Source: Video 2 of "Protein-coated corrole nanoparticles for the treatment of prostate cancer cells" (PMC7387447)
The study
The authors make nanoparticles of a lipophilic gallium corrole, (2)Ga, coated with human serum albumin (HSA), apply them to cultured human DU-145 prostate cancer cells, and study how the corrole enters the cells and what it does to them.

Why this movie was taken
It is part of a set monitoring intracellular calcium at two nanoparticle doses and with HSA alone as control. Live DU-145 cells were loaded with the calcium indicator Fluo-8 AM (4 µM, 30 min; brighter when calcium rises), washed three times, and given 20 µM (2)Ga/HSA nanoparticles at the moment imaging began (t = 0). Single greyscale panel: Fluo-8 fluorescence through a FITC filter, ×20 objective, IN Cell Analyzer 2000. Clock at upper left in min:s, 00:00 to 10:00; 21 frames, so about 30 s apart if evenly spaced. No scale bar.

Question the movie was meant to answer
Does the intracellular calcium signal change after the nanoparticles are added and, if so, when, in which cells, and for how long?

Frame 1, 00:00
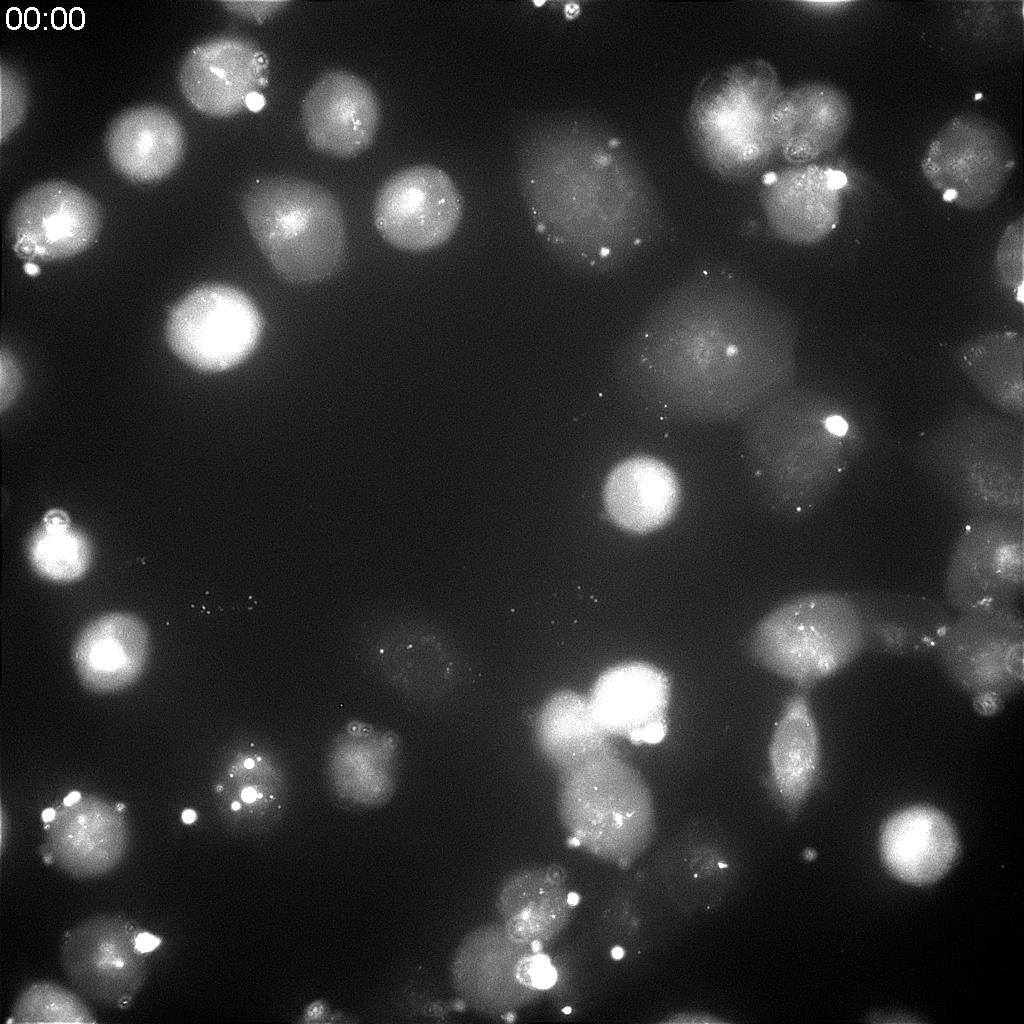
These are DU-145 cells, a human prostate cancer line, loaded with Fluo-8, which intracellular esterases trap after cleaving its AM ester. A resting cell normally keeps cytosolic calcium near 100 nM, about ten-thousand-fold below the medium, by pumping it out across the plasma membrane and into the ER; mitochondria buffer surges. Opening ER channels or plasma-membrane channels, or damaging the membrane, would let calcium flood in. The experiment asks whether albumin-coated gallium corrole, just added, disturbs this balance, and whether cells recover.

At time zero the population is already uneven. Several compact, rounded cells fluoresce strongly, some to saturation, while broad, spread cells are dim and one spindle-shaped cell is intermediate. This need not mean different calcium levels: Fluo-8 is non-ratiometric, so a thick or heavily loaded cell also looks brighter. The rounding could reflect incomplete spreading, mitosis or stress, and saturated cells could hide a further rise. Bright puncta inside many cells are probably dye sequestered in organelles such as lysosomes, and the small bodies at some cell edges may be blebs or debris, present before the particles have had time to act. Each cell's own starting signal is therefore its baseline, and the dim, spread cells have the most room to report a rise.

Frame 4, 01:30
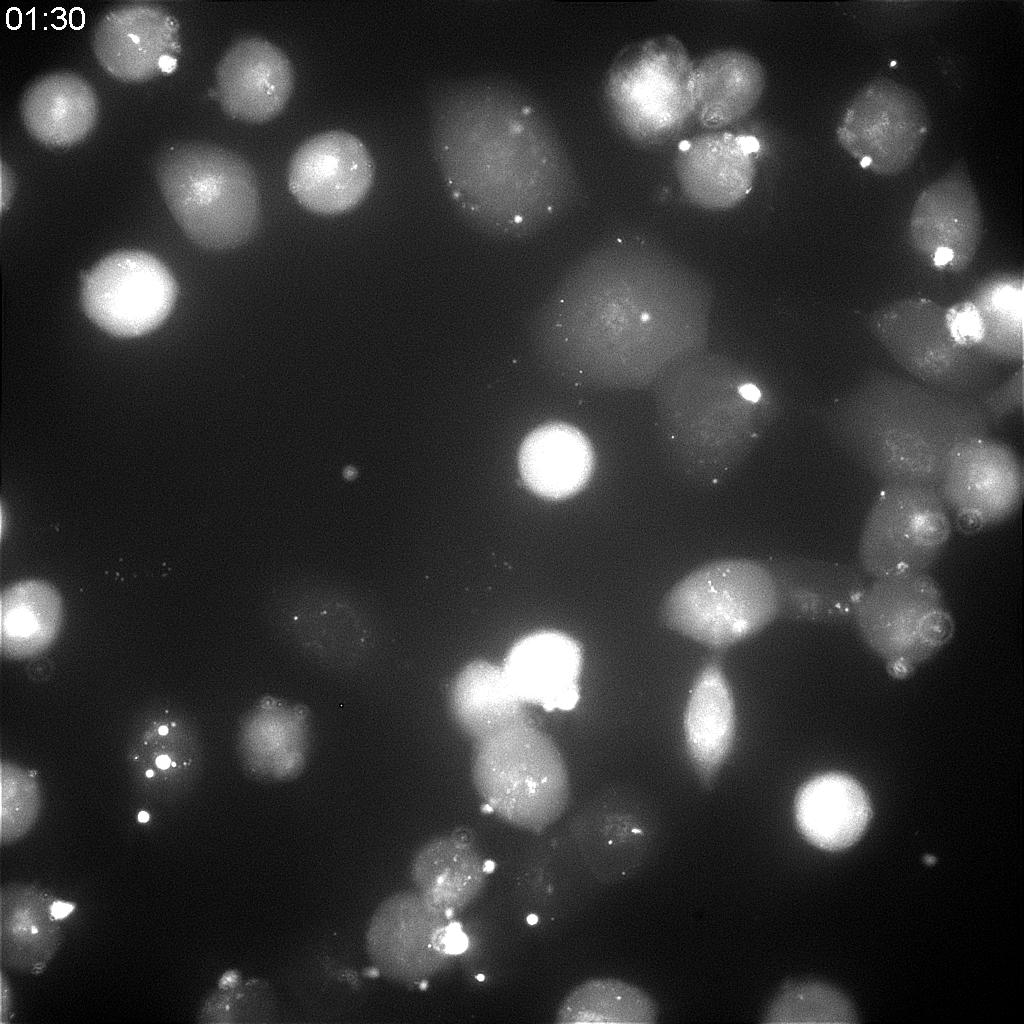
Calcium is probably beginning to rise in a subset of the DU-145 cells, within 90 seconds of nanoparticle addition. The spindle-shaped cell brightens mainly between 01:00 and 01:30, by about a tenth, across both its cytoplasm and its nuclear region, as expected when calcium spreads through the cell and crosses nuclear pores. The central rounded cell climbs until saturation hides more, and the small irregular, knobbly cell gains about a quarter. Most spread cells and the rounded cells of the upper group gain a tenth or less, so the response is not yet population-wide.

The gradual climb, without a visible peak and fall, suggests sustained entry or store leak outpacing the pumps, though brief spikes could be missed at 30-second sampling. The study's albumin-only movie shows no rise over this interval, which makes albumin or handling an unlikely sole cause. In its uptake movie, another field, corrole rims the cells at once and cell interiors outshine the medium by 01:30, so both plasma-membrane and internal targets are plausible this early. The field shift before 00:30 changes each cell's illumination but cannot explain the later rise. The responding cells keep their outlines, so there is no visible sign of lysis.

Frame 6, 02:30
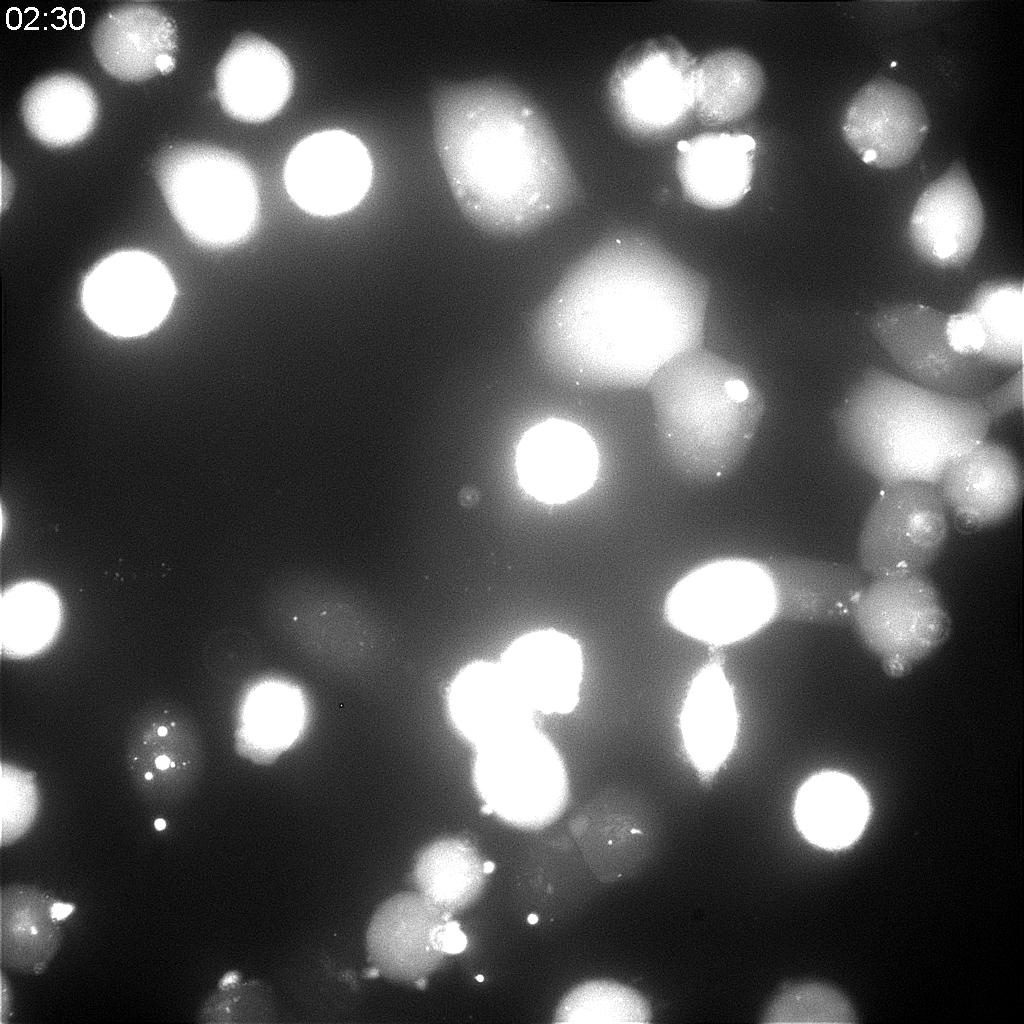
The calcium rise has now spread to most of the DU-145 population, and it accelerates sharply. Many cells already step up between 01:30 and 02:00, when the spindle cell saturates, and the jump by 02:30 is larger: the saturated area triples within 30 seconds. Even the dim, spread cells brighten strongly, swamping their puncta, so this is a genuine cytosolic and probably nuclear rise rather than a thickness effect. A minority lag, rising by only a third or so: the thin arm touching the saturated oval cell, the pointed spread cell beside a bright neighbour in the right-hand cluster, and several dim, punctate cells. Such unequal rises argue against a change in exposure.

Widely separated cells surge together while some touching neighbours differ, which fits a shared stimulus pushing each cell past its own threshold better than a wave through junctions; released ATP could still contribute. The slow-then-steep course suggests amplification, perhaps calcium-triggered ER release or growing plasma-membrane leak, which this movie cannot separate.

The small irregular cell loses most of its knobs and rounds up as it saturates, perhaps through cortical contraction. Responding cells still hold their dye, so gross membrane rupture is unlikely so far.

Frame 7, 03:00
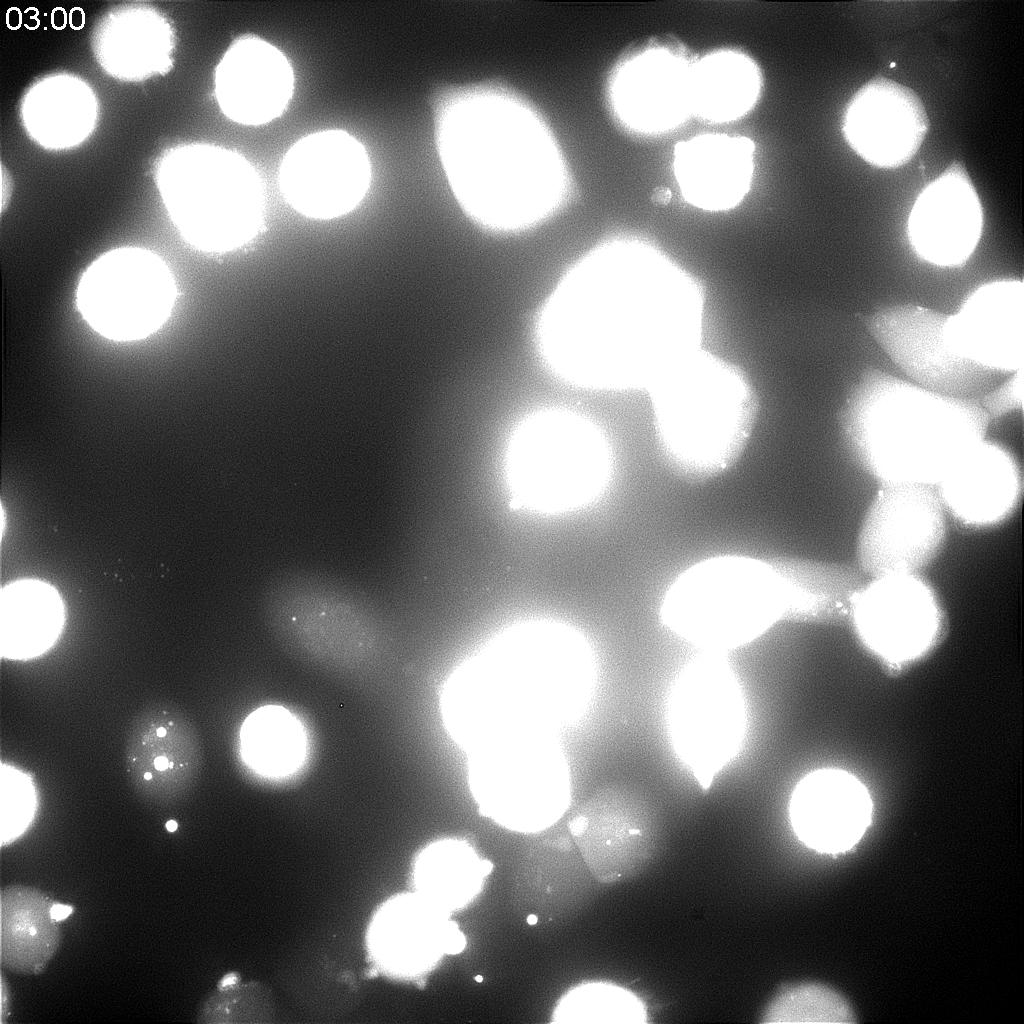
Calcium is now very high in nearly all the DU-145 cells, and most of the laggards have joined within 30 seconds. The thin arm beside the oval cell and the pointed spread cell of the right-hand cluster, both behind their neighbours at 02:30, nearly double in signal, so they were delayed rather than resistant. The spread cell touching the large bright one, already rising at 02:30, now largely saturates. This staggered but converging response fits one shared insult with different latencies, probably calcium entry or store release overwhelming the pumps.

The dimmest punctate cells have also risen, roughly one-and-a-half- to twofold from their own low start, although haze from bright neighbours supplies part of that. Weak dye loading therefore explains them better than absence of a response.

Saturation now hides further rises or small recoveries in most cells. The central rounded cell and the spindle cell look wider, but glare could mimic swelling. The brighter haze around the clusters is probably out-of-focus light, though some dye leakage cannot be excluded. The small irregular cell completes its rounding and shifts slightly, perhaps through loosened adhesion or contraction. Tiny beads begin to edge the pointed upper-left cell, possibly its first blebs.

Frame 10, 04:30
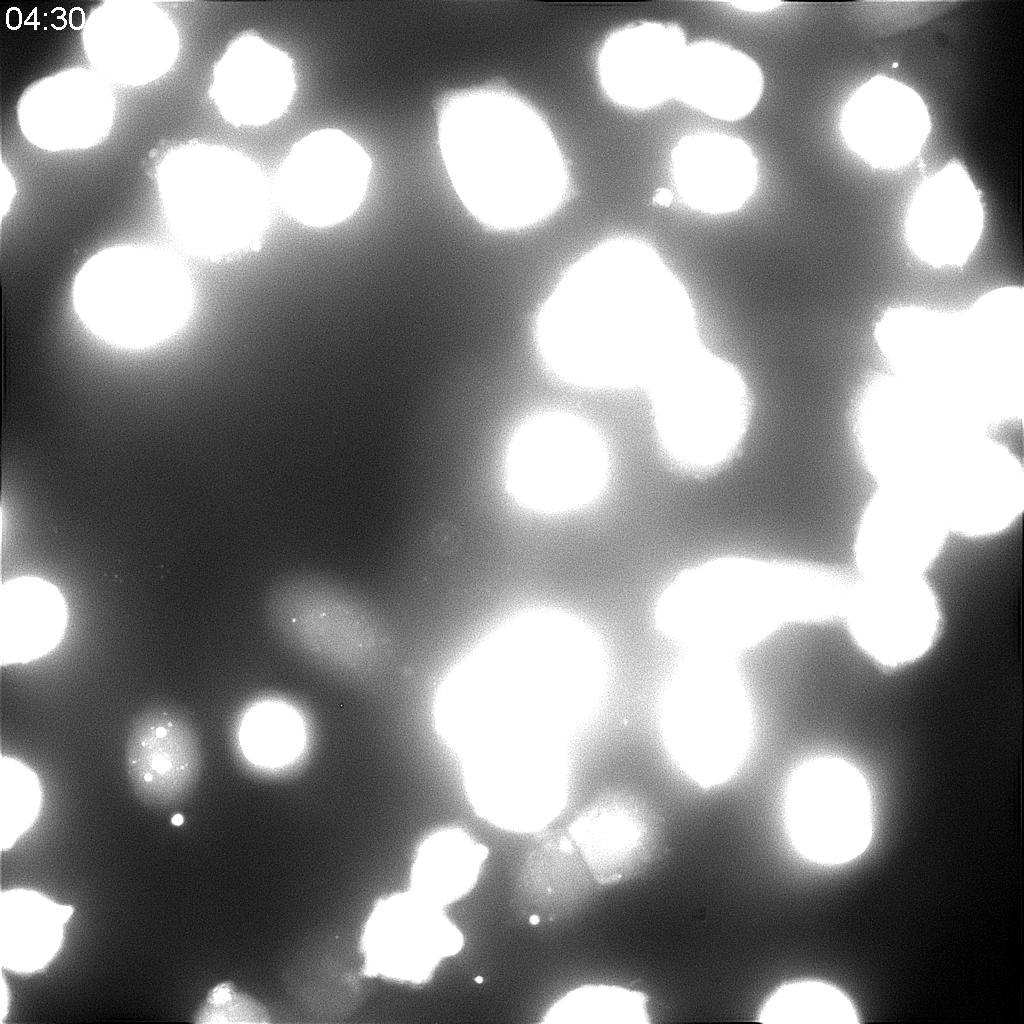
Almost no DU-145 cell is keeping calcium at its starting level now. The dim spread cells of the right-hand cluster saturate by 03:30, and the punctate cell at the left edge follows by 04:00. The remaining dim cells, beside the lower clump and at lower left, reach about three times their starting signal or more, though haze adds to this, and one beside the clump saturates over its centre, probably its nucleus or simply its thickest part. Their response argues against prior damage; low dye loading or a longer latency fits better. The whole-field signal levels off from 04:00, so calcium has plateaued, or the dye or camera has, and saturation could hide partial falls.

Shape changes are appearing too. The spread cell of the right-hand cluster loses its pointed tip as it brightens, which glare would not do; calcium-driven myosin contraction is a plausible cause. From 03:30 small round blebs fringe the pointed upper-left cell, and its rounded neighbour raises a bulge whose position changes by 04:30, so its cortex is probably yielding in one place and recovering in another. The cells still retain dye, so wholesale membrane rupture remains unlikely.

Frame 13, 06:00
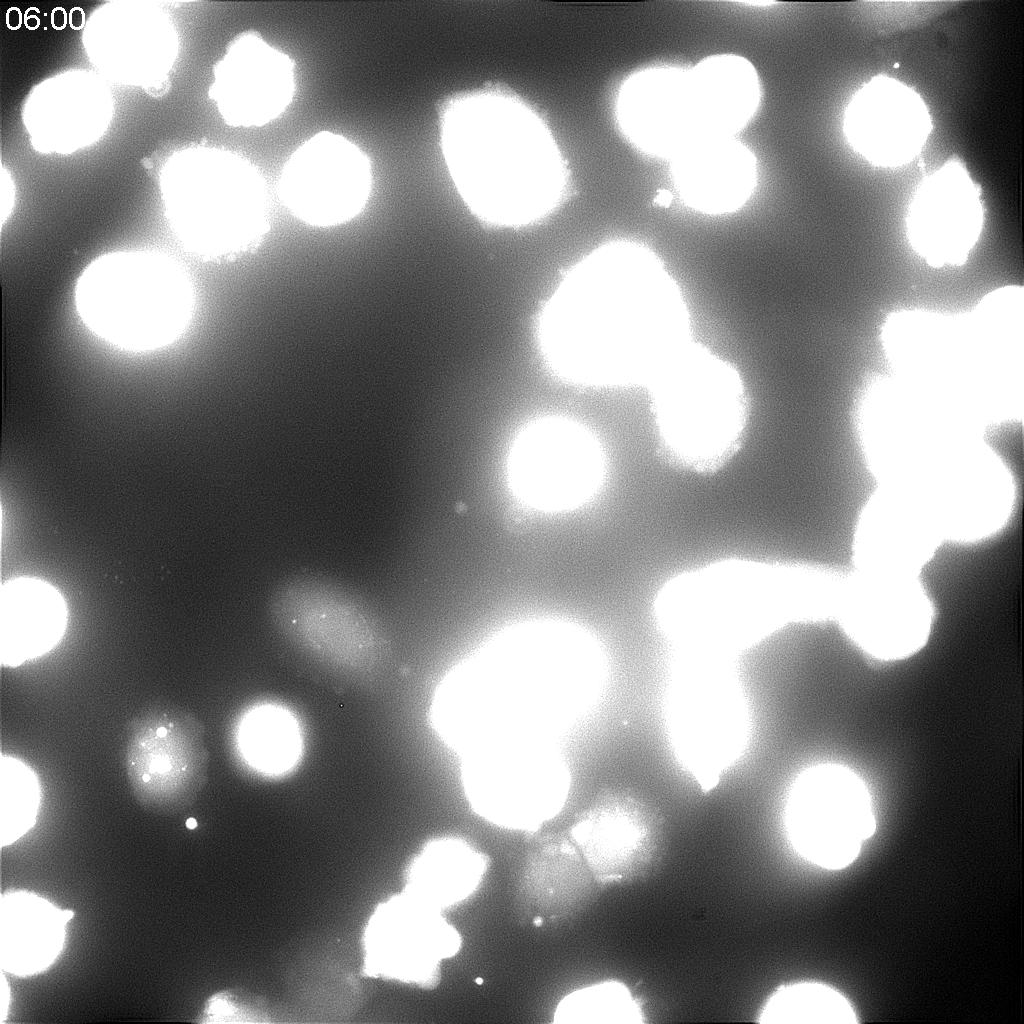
The DU-145 cells hold calcium high while their surfaces keep giving way: blebbing continues and spreads. Rounded protrusions edge the pointed upper-left cell and its neighbour, and the isolated rounded cell at lower right, uneven since 03:30, has a distinct side bulge by 06:00. The dim punctate cell gains a scalloped margin, and because it is unsaturated, glare cannot explain this. Blebs form when cytoplasmic pressure pushes membrane off a weakened or contracting actin cortex. Sustained calcium could drive this through myosin contraction or calpain cleavage of cortical links, though the corrole might also disturb the cortex or membrane directly.

The joined pair near the top pivots after 05:00 until it meets the cell below, probably because weakly attached, rounded cells drift.

The dim cells have stopped brightening, and a cell at the bottom edge peaks near 05:00, then dims as it draws out of view. Saturated outlines shrink slightly across the population, by roughly 5–15%. Bleaching or focus drift could do this as well as a partial calcium decline, because the albumin-only movie also fades, so no cell shows a clear recovery. None shows sudden dye loss.

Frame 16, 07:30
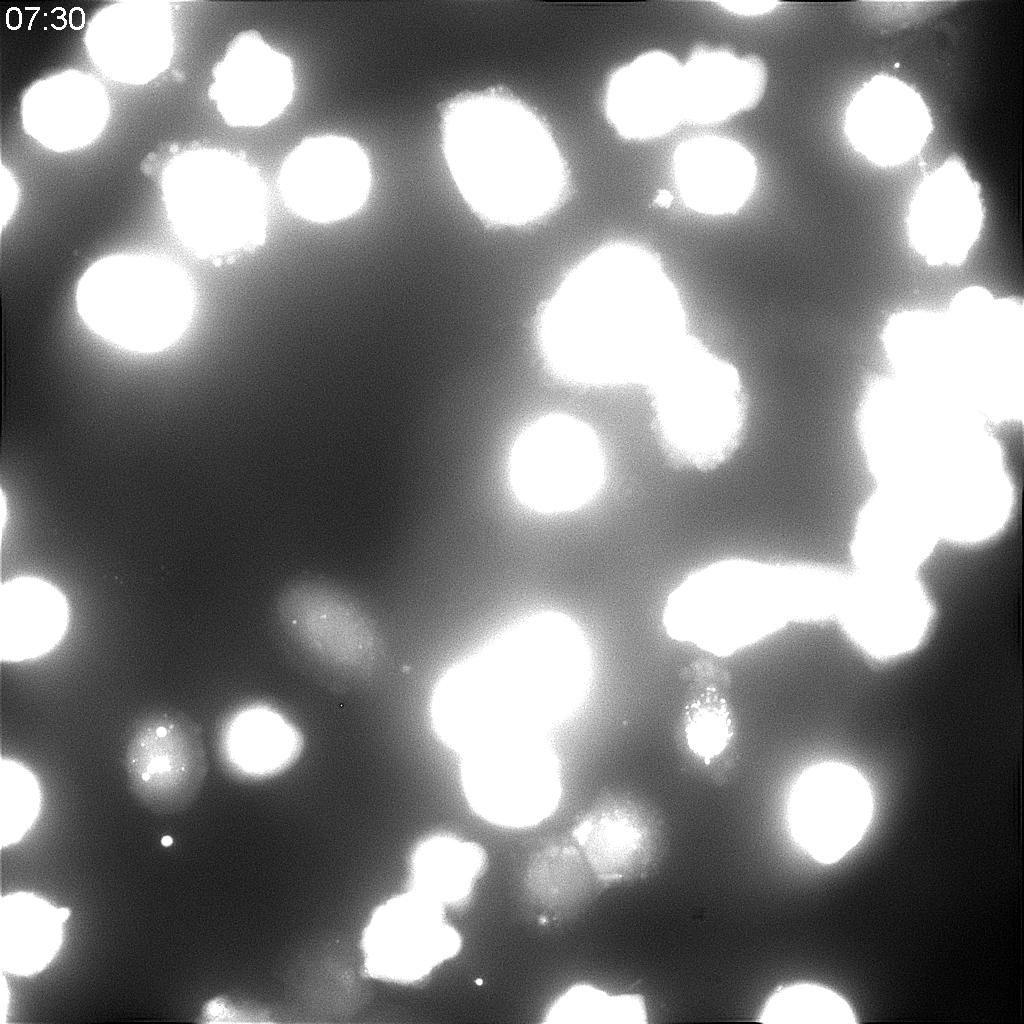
One DU-145 cell has probably lost its membrane barrier, the first strong sign of lysis after minutes of calcium overload. The tapered cell beneath the elongated arm of the right-hand cluster is still saturated at 06:30. By 07:00 its glare is gone and blebs show at both ends, and by 07:30 its Fluo-8 collapses, leaving a bright centre, probably the nucleus, scattered puncta and faint blebs. Dye escape through a permeable membrane would drain the cytosol while organelles keep sequestered dye. Calcium recovery could also dim Fluo-8, but such an abrupt fall in a blebbing cell makes it less likely. Its neighbour stays saturated, so failure is cell by cell.

Most others keep high calcium and their dye. The isolated lower-right cell loses its side bulge and gains one below, so its cortex still remodels, while an upper-left cell's bleb cluster grows. A smooth spherical bleb emerges from the right-hand cluster by 07:30. The top pair becomes lobed and separates from the cell below.

The dim cells have shown no such abrupt fall, and they brightened earlier with the rest, so they were probably poorly loaded rather than already leaky.

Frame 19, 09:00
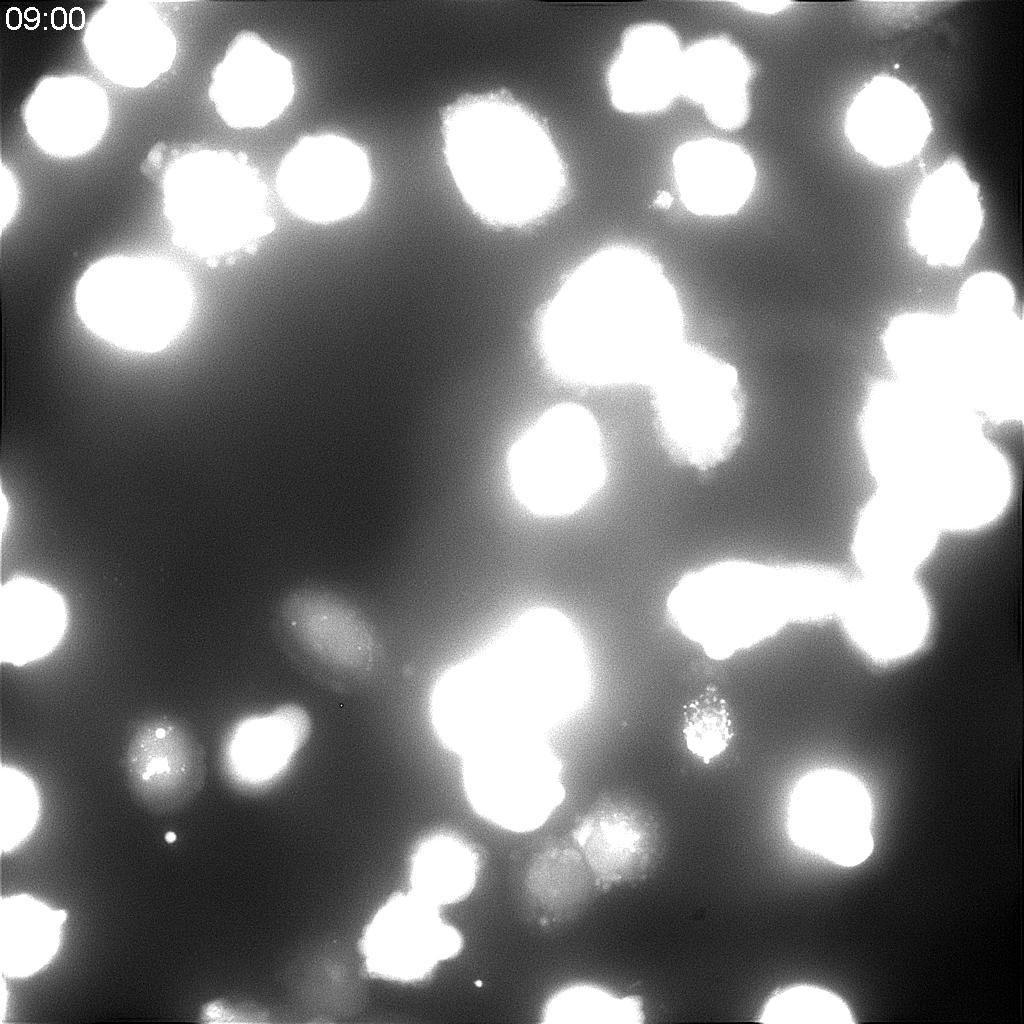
More DU-145 cells are now blebbing, and the new blebs are large and smooth. The central rounded cell, nearly round at 07:00, begins to bulge at 07:30 and bulges clearly from 08:00. The lower-right cell's bulge enlarges and shifts to one side, a lobe swells from the lower clump, and the spherical bleb on the right-hand cluster, present at 07:30, enlarges. In other cells a bleb is retracted over 1–2 minutes as a new cortex forms beneath it and myosin pulls it back [PMC4632591]. These have lasted about that long or less, so they do not yet show that cortical repair has failed, and the lower-right cell has already absorbed one bulge. Sustained calcium may still slow repair.

The small isolated cell at lower left extends a protrusion that is not saturated, probably because it is thin, though early dye loss is possible.

The leaking cell keeps fading: its end blebs almost vanish while puncta persist, which supports membrane failure over calcium recovery. No other cell shows a comparable collapse. The dim cells fade only slightly, no more than bleaching or focus drift might explain, and no saturated cell drops below saturation, so there is no clear sign that the pumps are catching up.

